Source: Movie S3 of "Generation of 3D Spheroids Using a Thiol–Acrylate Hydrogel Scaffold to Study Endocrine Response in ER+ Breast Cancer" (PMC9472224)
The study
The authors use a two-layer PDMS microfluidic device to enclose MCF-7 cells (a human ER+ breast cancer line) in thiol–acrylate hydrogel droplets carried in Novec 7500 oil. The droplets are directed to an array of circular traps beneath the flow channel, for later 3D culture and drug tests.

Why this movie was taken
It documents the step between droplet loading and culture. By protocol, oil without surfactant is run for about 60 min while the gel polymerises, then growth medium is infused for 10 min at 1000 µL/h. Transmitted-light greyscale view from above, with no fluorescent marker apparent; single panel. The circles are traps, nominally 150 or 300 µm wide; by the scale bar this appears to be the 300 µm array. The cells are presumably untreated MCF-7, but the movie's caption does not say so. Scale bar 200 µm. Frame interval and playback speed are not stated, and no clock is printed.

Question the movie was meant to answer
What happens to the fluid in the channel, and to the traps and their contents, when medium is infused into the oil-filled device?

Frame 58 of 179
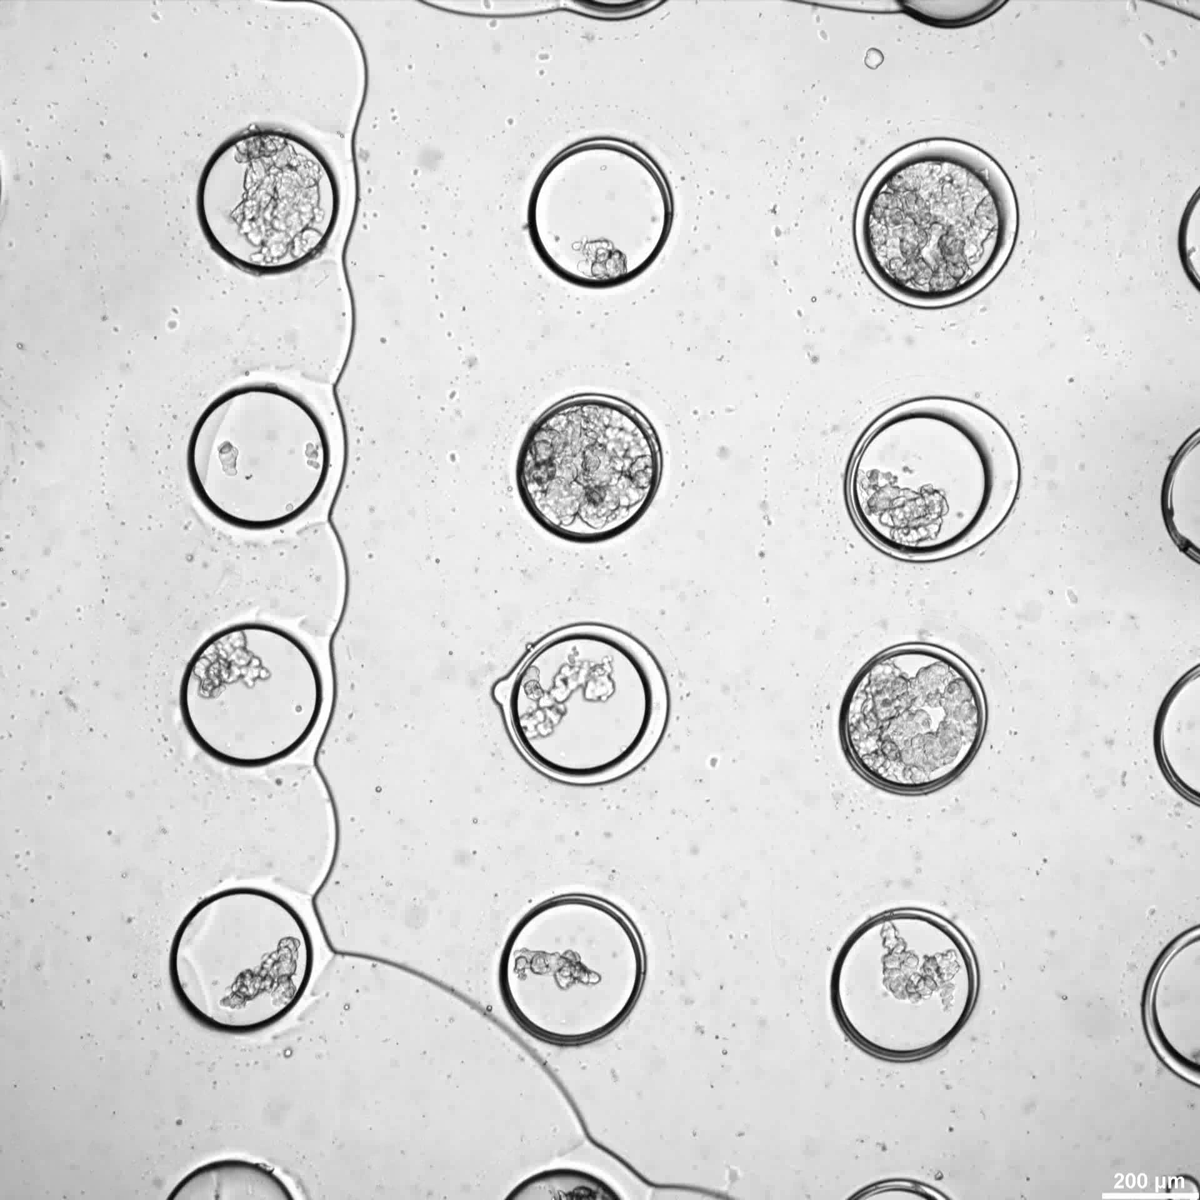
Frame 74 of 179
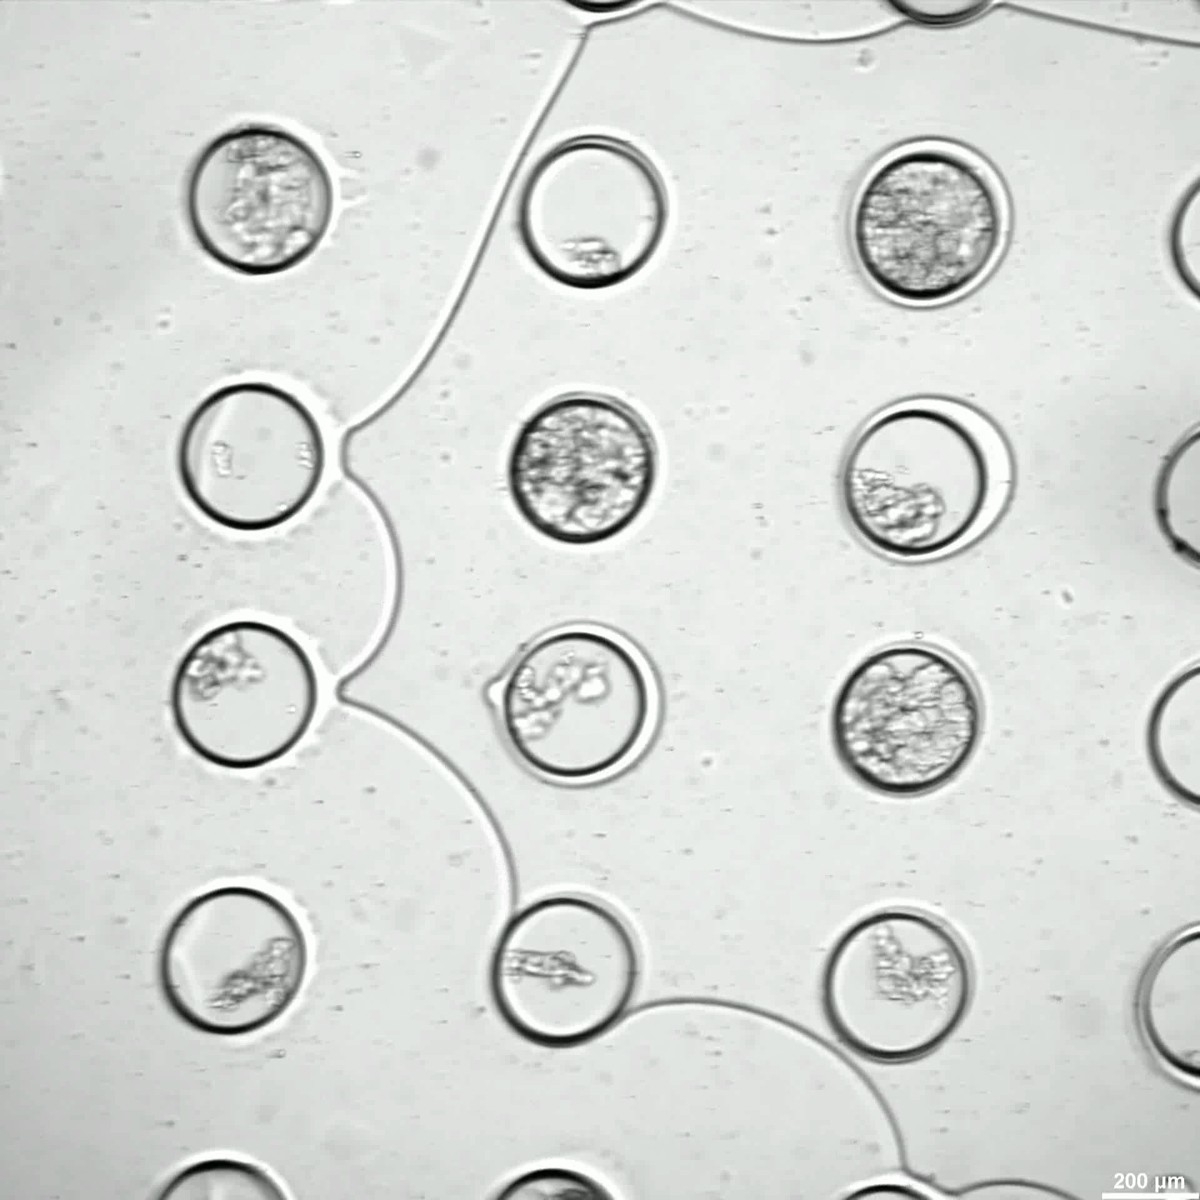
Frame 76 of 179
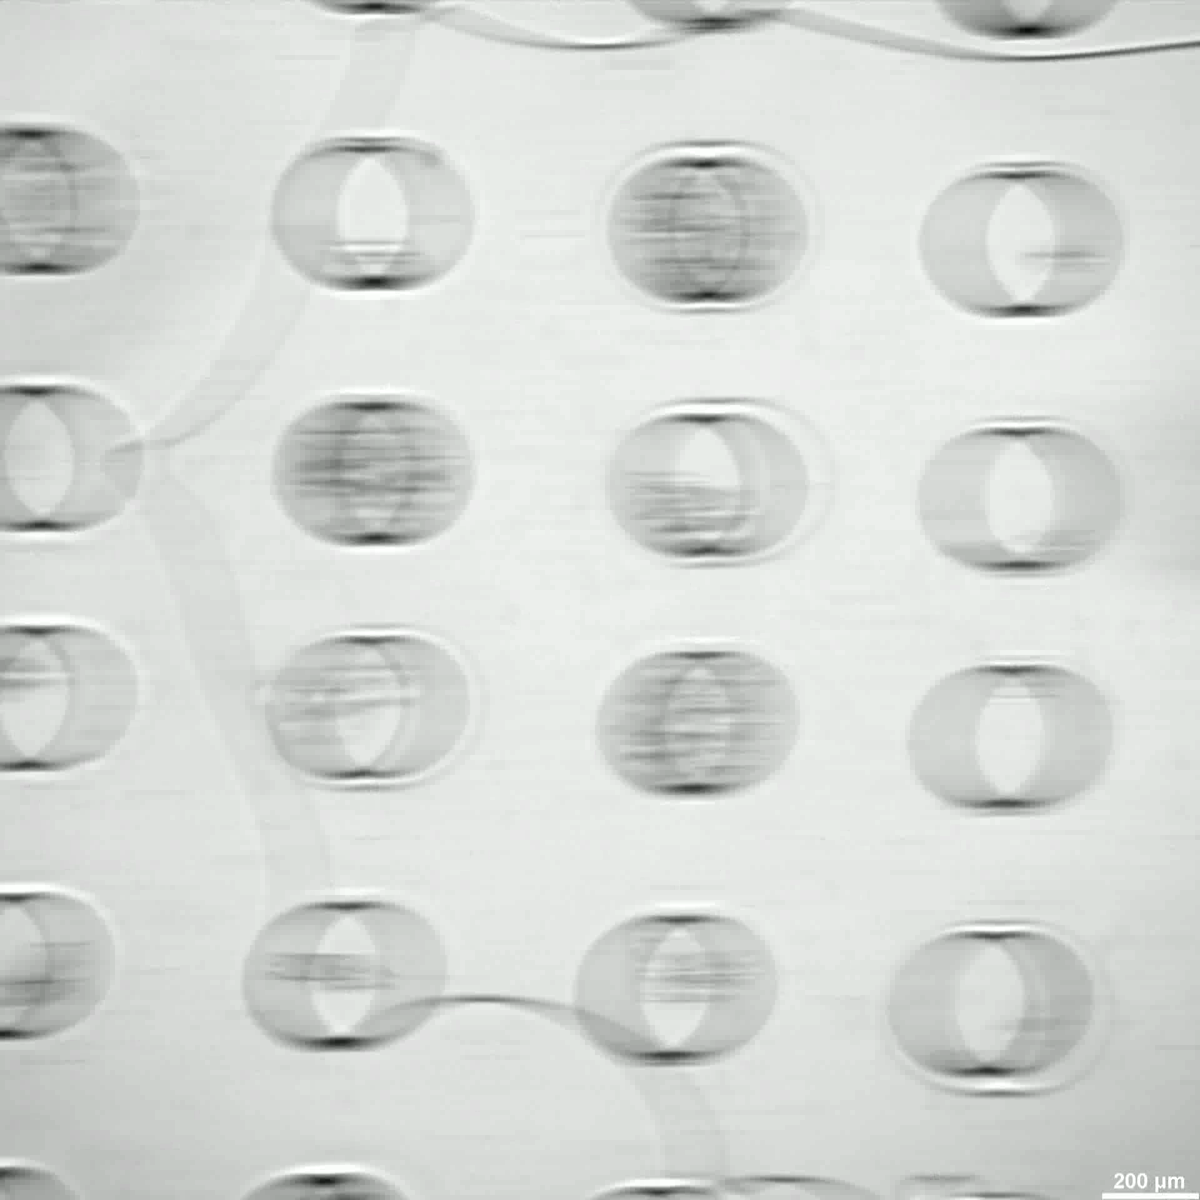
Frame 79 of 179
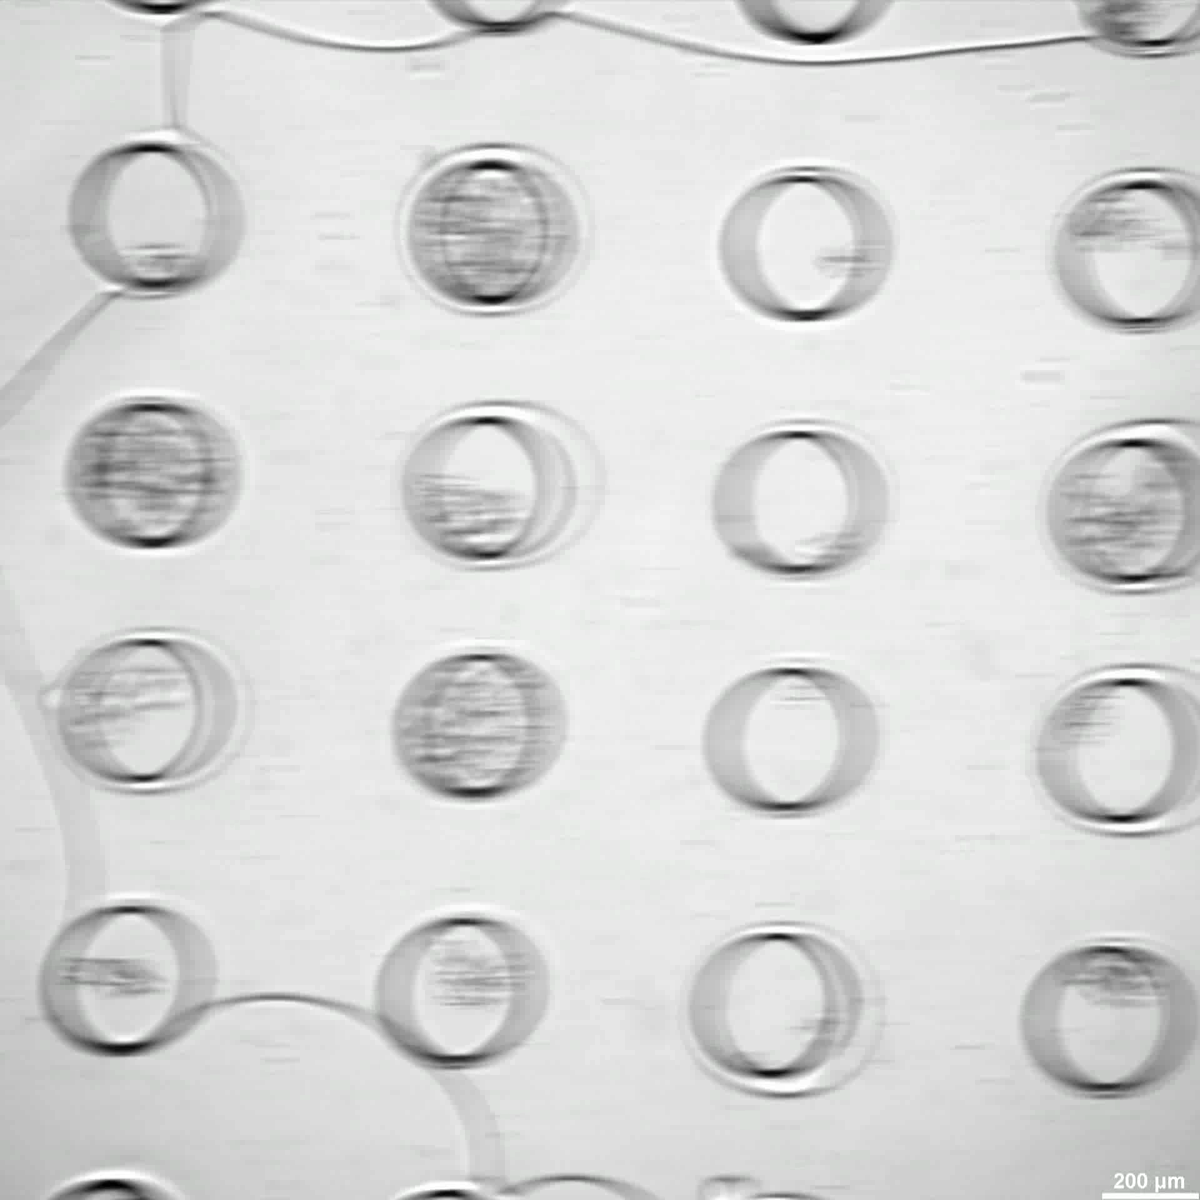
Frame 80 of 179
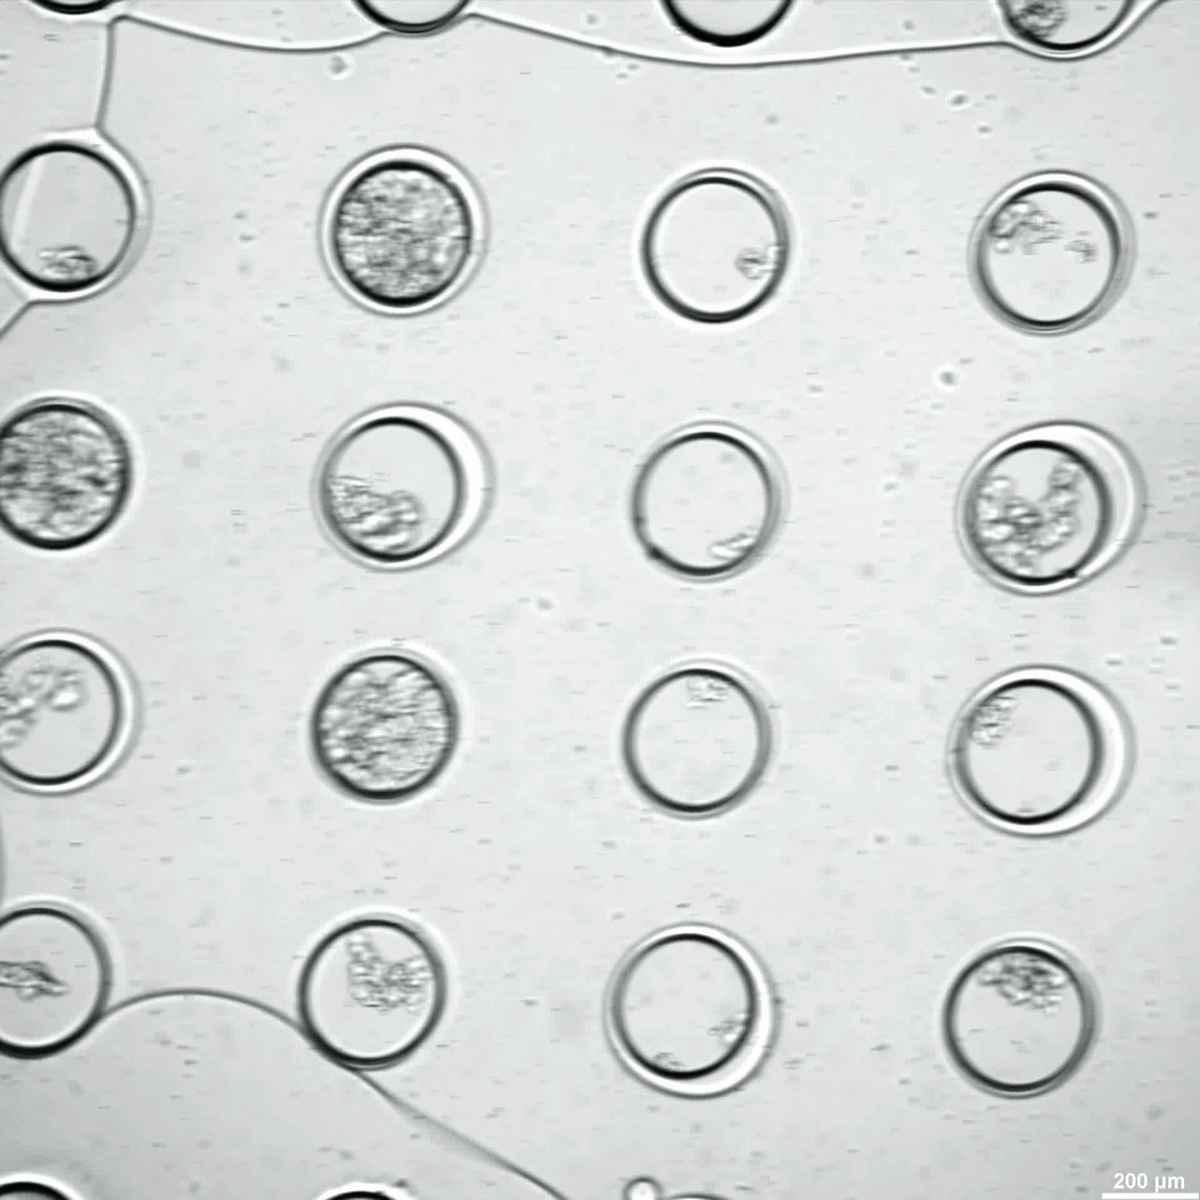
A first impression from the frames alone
Curved internal lines appear on the side of the well the front came from. Seen: wells that looked evenly clear in oil gain a persistent arc after the front passes, usually on the trailing side. When the front came from below, as for the low clump-bearing trap at 92, the arc lies at the bottom; fronts arriving from the left leave it on the left or upper left. The notes mention the arcs but not this matching polarity. Inference: the passing meniscus may peel the gel from the wall on the first-wetted side, push it toward the far wall, or leave an oil sliver there. A gap would give medium a side route to the cells and weaken anchoring.

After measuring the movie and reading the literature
New edges form where medium first touches wells
When culture medium pushed oil out of a chip of cell-filled gel droplets, 9 of the 10 wells that could be judged gained a new curved edge on the side the medium touched first, possibly because the gel came slightly away from the wall there.

What cannot be settled comes first: nothing in this movie labels gel, medium or oil, so the identity of the new edge is inferred, and no other movie shows the exchange step.

What is seen is clear. The medium front runs up to a droplet, rests tangent to its outline, then jumps round it as the droplet's protruding rim disappears. In 9 of 10 scorable wells a new arc appeared inside the well, on the side touched first. One well showed none, and an eleventh was too packed with cells to score.

By eye, arc and contact directions differed by a median of 9 degrees, and no shuffle of contact directions among wells matched this. The eye scoring was not blind. An automatic sector score, run at four settings, gave medians of 11 to 26 degrees and shuffle p values of 0.0006 to 0.011 for the same wells; individual wells missed, one by about 150 degrees at two settings. Contact direction was stable in 9 of 11 wells; in two, the side had to be judged from the images. All fronts arrived from the left half or from above or below, so the opposite direction is untested. Focus was steady at five events, and in-oil controls scored low, although the weakest well overlapped the control range.

The best explanation is that the oil film breaks at the contact point, medium joins the droplet there, and the gel edge draws back locally or is undercut. The arc is about a quarter as contrasted as an oil/water outline, which suits a boundary between two watery materials, though only three wells gave a clean blank. A thin oil lens or a surface crease remains possible. The suggestion that the gel is pushed to the far wall is not supported: cells scarcely moved. In one well the clump under the arc was rearranged while a distant clump moved with the stage. A side route for medium and weakened anchoring are untested.

The source paper uses the movie only for oil replacement. Its Figure 2A shows similar faint boundaries at day 0, gone at day 1, without comment; Methods place that imaging in oil, which counts against my reading unless those traps were already exchanged. Figures S4 and S6 show no resolvable arc. Searches found no report of this polarity. Capillary merging with local gel separation would be ordinary physics, and the scaffold is gone within two days, so the interest is practical and modest.

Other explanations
1. Thin oil lens or retreating wall oil film on the first-wetted side, about 23%. For: oil was the former wall fluid; bright ragged residues stay outside the rims. Against: weak arc contrast in the three clean wells.
2. Crease or step in the top of the gel without wall separation, about 12%. For: the bulge above the rim vanishes at the same moment. Against: arcs end on the wall ring and enclose clear segments; one plane cannot exclude it.
3. Pre-existing edge revealed by focus or index matching, about 4%. For: faint edges in Fig. 2A day 0, which Methods would place in oil. Against: steady focus at five events, low in-oil scores in eight of nine wells compared with every post-passage score and in J with its own (10 against 45), moving edges in F and H, alignment with contact.
4. General left-hand bias rather than local contact, about 1-2%. Against: shuffling contact angles among wells, which keeps any shared bias, rarely or never matched the data (p below 0.00005 by eye; 0.0006-0.011 automatic). Contacts span only 106-248 deg, so a front from the right was never tested.

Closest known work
PMC9472224 (source, opened) is nearest: same device and step; the arcs are in its movie and apparently in Fig. 2A, without description. Left as new: their side follows first contact in 9 of 10 scorable wells, and they appear at merging.
PMC12177710 (opened at passages): the group's later use of 300 um traps and oil-to-medium exchange; those passages mention no such edge.
PMC9317764 (opened): dark bright-field droplet outlines come from refraction at the meniscus and narrow as refractive indices approach; supports the contrast argument, but has no gel or wells.
PMC8831896 (abstract only): transfer of cell gels out of oil on chip; not about wall separation.
Searches on trap arrays, gel delamination from PDMS, anchored droplets, residual oil in wells and gel deformation at an aqueous front found no match. Title-and-abstract search of open papers is weak evidence of absence. The supplement cites Sart et al. 2017 (Nat. Commun.), not opened.

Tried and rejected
Raw-difference scoring was dominated by cells; a cell-masked version left too few pixels and crashed. A sector score was then run at four settings, all reported; it depends on the mask. The radial tracker for D jumped to another structure from 142, so D's flattening is by eye. Bulk gel displacement was tested and rejected. First script failed on a missing module. With no frame interval and many near-duplicate frames, no speeds or durations are claimed.

